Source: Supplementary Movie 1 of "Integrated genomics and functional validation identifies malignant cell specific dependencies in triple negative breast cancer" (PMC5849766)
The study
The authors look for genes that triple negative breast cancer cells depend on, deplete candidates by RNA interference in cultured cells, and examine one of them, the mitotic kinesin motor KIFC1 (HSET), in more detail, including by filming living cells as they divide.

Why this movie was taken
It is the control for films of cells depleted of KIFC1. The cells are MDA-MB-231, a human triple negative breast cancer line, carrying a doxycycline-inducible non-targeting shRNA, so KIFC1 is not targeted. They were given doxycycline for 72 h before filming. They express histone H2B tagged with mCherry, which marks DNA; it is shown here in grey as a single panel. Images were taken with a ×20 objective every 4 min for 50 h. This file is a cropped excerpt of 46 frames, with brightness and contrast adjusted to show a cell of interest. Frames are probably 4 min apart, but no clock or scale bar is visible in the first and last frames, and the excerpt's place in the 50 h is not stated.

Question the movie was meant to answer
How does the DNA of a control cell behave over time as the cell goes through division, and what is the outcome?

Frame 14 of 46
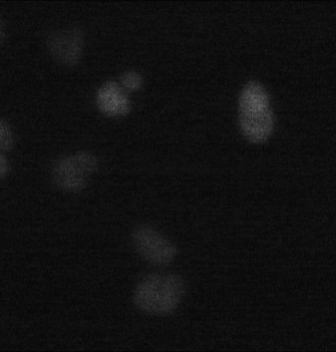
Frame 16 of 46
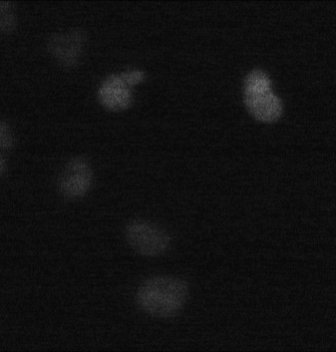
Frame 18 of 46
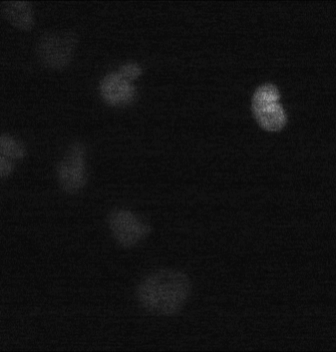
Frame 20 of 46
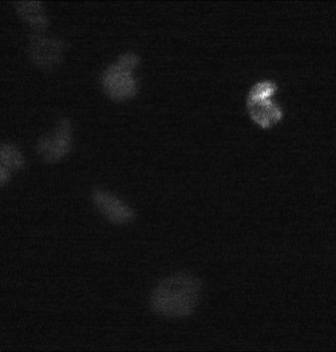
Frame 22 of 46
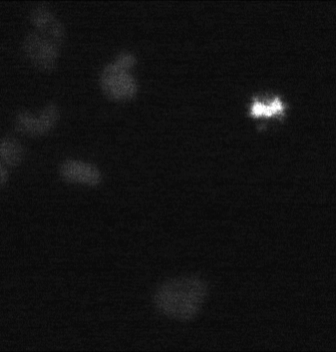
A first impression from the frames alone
A single-sided notch forms before visible condensation and becomes a chromatin-free wedge. The frames show a shallow waist at 14, a bean shape at 16-17, a cleft at 18, partial relaxation at 19 and a wide C-shaped gap at 20, always on the same flank although the nucleus moves. Dynein-driven centrosome invagination of the envelope in late G2 and prophase is established knowledge. One notch rather than two opposite dents would suit centrosomes that had not yet separated, or several grouped together, which matters in a KIFC1 study; this is inference. Ordinary squeezing of a soft nucleus in a migrating cell is the main alternative.

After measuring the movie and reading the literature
One-sided nuclear dent precedes chromosome condensation
In one filmed control breast cancer cell the nucleus became dented on one side about 12 minutes before its DNA visibly condensed, but similar dents occur in neighbouring nuclei that did not condense while watched, so the dent cannot be read as the place where the spindle-forming centrosomes sit.

No test of the proposed cause was possible: no channel marks centrosomes, microtubules or lamin, and dynein was not inhibited.

What is seen is a notch in one control cell. Through frame 13 its nucleus is an oval with shallow, scattered irregularities (1.5 +/- 0.4 px). At frames 15-18 the deepest concavity is 2.3-2.8 px and stays at 28-39 degrees; it falls back at 19 and opens to 6.3 px on the same flank at 20. Frame 14 is within baseline depth. Texture rises from 18, so the notch leads visible condensation by about 12 min. Against it, solidity does not separate frames 15-18 from baseline, a stricter threshold gives equal depth at frame 11, and the nucleus shrinks and brightens as the notch appears. Constancy of angle is the strongest evidence.

Of five mitotic entries viewed, four are notched before texture rises; the fifth shows no clear notch but is overlapped. Three of the four are in films of KIFC1-depleted cells, so control evidence is one cell. One notch on one constant flank is seen in only one of four: movie 2's filmed notch drifts, the bystander's changes side, and movie 3's cleft becomes two-sided.

Specificity is not shown. A kidney-shaped nucleus in movie 2 keeps a concavity over 28 frames without condensing (2.5-5.2 px at the lowest threshold, 1.5-4.3 at the highest), and a budded nucleus in movie 1 stays indented. Both were selected, so they give no frequency, but they meet part of the first reader's own refutation test.

Movement is a strong rival for the first dent: the nucleus shifts 5-14 px per frame as it forms and jumps 28 px at 17-18 while neighbours stay put. Similar single steps earlier gave no notch. Centrosome-mediated invagination at G2-M is established and fits the later deepening, but the notch lies about 60 degrees from the final spindle axis, and U2OS control centrosomes reach opposite sides before entry. The step from one notch to one centrosome group is unsupported.

The source paper prints indented starting nuclei in Fig. 5c, d and e without comment; passages found discuss only outcome, and supplementary figure pages were not viewed. Nearest opened work is PMC10791920. What remains new is one control cell's notch timing. I commit to an ordinary soft-nucleus dent, perhaps deepened by microtubule forces near breakdown, of low interest.

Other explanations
1. Movement or squeezing (40% for 15-17). For: the notch appears during displacement of 5-14 px/frame; dents are present in other nuclei. Against: it outlasts the 28.5 px jump at 17-18, and deepens most at 20. Earlier steps of similar size (8.3 px at frame 5, 9.9 at frame 10) did not produce it.
2. Pre-existing lobulation or fold revealed by compaction (25% for 15-17). For: area falls as the notch appears; movie 3's cleft lasts about 12 frames. Against: this nucleus had no localised notch in frames 1-13.
3. Nascent spindle or chromatin redistribution at/after breakdown (30% for 18-20, mainly frame 20). For: texture is 0.183 and chromatin is triangular at 21. Against: the gap opens at the earlier notch angle.
4. Noise, focus or display (5% for 15-17; likely for frame 14 alone). For: solidity and the 0.65 threshold do not separate 15-18 from baseline by depth. Against: constant angle at three thresholds for 15-18, and visible by eye.

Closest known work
Nearest opened: PMC10791920 (passages). Same: live H2B/tubulin imaging of mitotic entry, including a breast cancer line (MDA-MB-468), and a statement that centrosome-mediated envelope invaginations at G2-M were reported earlier (Georgatos 1997, Beaudouin 2002, Salina 2002, Turgay 2014; not opened). Differs: in the passages read, no H2B notch timing and no MDA-MB-231. What is left as new: one control MDA-MB-231 cell with a notch about 12 min ahead of texture.
PMC8014196 (review, passages opened): dynein-driven, microtubule-dependent pulling makes holes and clears membrane; no notch timing in passages read.
PMC2850381 (passages opened): control centrosomes in U2OS move to opposite sides just before entry, which speaks against assuming a single centrosome group.
PMC7262599 (opened) and PMC13258745 (opened): no match for invagination/indentation terms. PMC7290758 (passages opened): centrosome separation and Golgi before breakdown; no notch statement found.
PMC9376816 and PMC6563141 (abstracts only): nuclei deform under obstacles or confinement, the latter including MDA-MB-231.

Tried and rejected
Convex-hull distance depth put frame 20's defect on the wrong side because the dim lobe was cut; replaced by contour-to-hull depth at three thresholds. The all-nuclei survey is inflated by touching and dim nuclei, so no frequency is claimed from it; taken at face value it would speak against specificity (60% of main-movie objects at 2.3 px or deeper). High-threshold tracking of the kidney nucleus kept only its bright lobe and gave 0.8-1.6 px; at lower fixed thresholds (22, 28, 34) depth was 2.5-5.2, 2.2-5.8 and 1.5-4.3 px, so its depth depends on threshold and a small dim body lies beside it. Movie 2 bystander at frames 34-47 overlaps another nucleus and shows no clear notch; counted as the non-supporting entry. Not run: systematic scoring of every mitotic entry and of unselected non-dividing nuclei; nuclear rotation.

